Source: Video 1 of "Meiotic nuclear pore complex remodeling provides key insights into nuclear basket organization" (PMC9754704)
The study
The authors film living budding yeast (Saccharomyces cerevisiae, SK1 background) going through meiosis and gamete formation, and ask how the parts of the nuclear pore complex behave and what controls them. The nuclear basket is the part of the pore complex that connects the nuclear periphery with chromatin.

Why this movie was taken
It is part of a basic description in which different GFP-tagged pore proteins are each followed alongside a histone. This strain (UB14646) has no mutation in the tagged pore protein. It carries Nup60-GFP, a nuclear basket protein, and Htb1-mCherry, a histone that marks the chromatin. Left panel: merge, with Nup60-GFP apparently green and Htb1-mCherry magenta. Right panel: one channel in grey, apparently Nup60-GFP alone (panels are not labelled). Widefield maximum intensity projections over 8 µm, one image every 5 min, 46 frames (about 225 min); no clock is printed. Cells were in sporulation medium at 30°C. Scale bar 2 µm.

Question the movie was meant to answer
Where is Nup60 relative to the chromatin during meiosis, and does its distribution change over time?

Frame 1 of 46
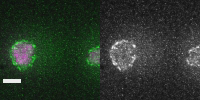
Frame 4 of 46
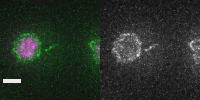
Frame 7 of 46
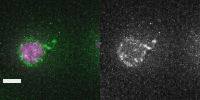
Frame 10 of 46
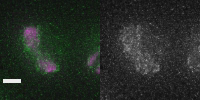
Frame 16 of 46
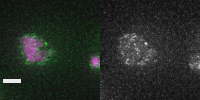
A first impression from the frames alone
Nup60 rim turns into a nuclear haze at anaphase I and starts to return within about 5 minutes. Seen: the beaded rim dims by frame 8. At frame 10 Nup60 is a weak, nearly rimless haze over both chromatin lobes and the bridge. Beads outline the lobes again by frame 11, while the lobes are still far apart. Dilution of pores over a stretched envelope would not reverse before the lobes recoil, so brief partial release of the basket is the better reading. Inference: a meiosis I kinase pulse such as Polo/Cdc5, reversed by phosphatase, could do this. It matters because meiosis I has no obvious need to shed pores, so basket release may be a cell-cycle event separable from pore discarding.

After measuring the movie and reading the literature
Part of the nuclear pore briefly lets go
In the first meiotic division of budding yeast, the pore protein Nup60 leaves the nuclear rim for a few minutes, spreads through the nucleus and then returns, which is the source paper's own main result.

What is untested comes first: neither the movies nor any passage I found in the paper tests the first reader's suggestion that a phosphatase reverses the release. The rest is real, and it is the source paper's main result.

In the one fully visible cell, Nup60 forms a beaded ring around the chromatin. As the chromatin stretches for the first meiotic division the beads fade into a haze, and one frame later they are back on both lobes. Bead contrast fell 24% in frames 9-10, more than three standard deviations of the seven earlier frames, and recovered at frame 11. Frame 8 shows only a slight dip, so the onset is later than first stated. Area and total signal were equal at frames 10 and 11, so neither recoil nor new protein explains the return.

The other movies hold one dividing cell each. Nup2 made the same excursion (-25%) and returned, 1 of 1. Nup60 without its membrane-binding helix lost beads and did not return, 1 of 1, though filmed every 15 min. Pom34 (0%), Mlp1 (-9%) and Nup60 lacking nine phosphosites (+5%) did not lose beads, 0 of 3. Some measures went against a clean picture: core/ring ratio and overlap with histone also rose in Mlp1, in the phosphomutant and slightly in Pom34, so these follow nuclear shape in part; by these measures Nup60 itself had not fully recovered by frame 12; and a different mask gave a small fall in the phosphomutant.

The counts that carry the conclusion are the paper's. It measures release in single sections in 53 Nup60 and 70 Nup2 cells against 62 Pom34 cells and times it in 111 cells, stating that Nup60 and Nup2 become transiently nucleoplasmic during anaphase I and citing this video. Cdc5 is necessary and sufficient, phosphosites mediate release and the helix is needed for return. Two results limit a pure Cdc5 account: the phosphomutant still partly releases, and release in metaphase arrest is weaker than in normal division. The paper also separates this event from the meiosis II one, and in fission yeast from pore sequestration (Fig. 10); pre-existing Nup2 returns.

The nearest other paper opened reports the meiosis II behaviour in this strain. What is left as new is only the phosphatase idea. Some Nup60 phosphopeptides stay high late in bulk culture, which does not favour it but cannot resolve ten minutes.

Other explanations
1) Dilution of pores over a stretched envelope, about 1%. For: GFP mask area rises 58% from frame 9 to 10 and peak signal falls. Against: beads return at frame 11 at equal area and total; 0 of 1 Pom34 and 0 of 1 Mlp1 cell lose beads on stretching; single slices. 2) Focus loss or projection blur, under 1%. For: one blurred frame would look alike, and single slices are not in the movie. Against: the paper's single slice of a UB14646 cell has index 0.94, 1.97, 1.23. 3) Bleaching, or degradation and resynthesis, under 1%. Against: total GFP steady; in the tag-exchange strain pre-existing Nup2 leaves and returns (montage and authors' text, no count given). 4) Whole-pore disassembly, under 1%. Against: Pom34 movie; Nup49, Nup120, Nup170 peripheral.

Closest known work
PMC9754704 (opened, source): same strain, event, video and kinase tests; nothing in the observation is left as new. Only the phosphatase idea was not found there. PMC6711709 (opened, passages): same strain UB14646, but basket return during and after anaphase II; no meiosis I event in those passages. PMC10987667 (opened by word search): meiotic phosphoproteome, no match for Nup60, nucleoporin or nuclear pore in the text. PMC9071577 and PMC7529410 (abstract openings only): Nup2 region in meiotic progression; ESCRT-III in pore sequestration.

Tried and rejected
First rim measure failed through a dilation bug. Rim/interior, core/ring and GFP-histone correlation were dropped as main evidence because they also change in Mlp1, 9A and Pom34. A check was rejected for five of its six series, as its mask included the scale bar; there the Nup60 correlation rise nearly vanished; the bead loss did not (0.304 to 0.228 and 0.215). A check repeats it with the bar excluded. Neighbour cell rejected as cropped.

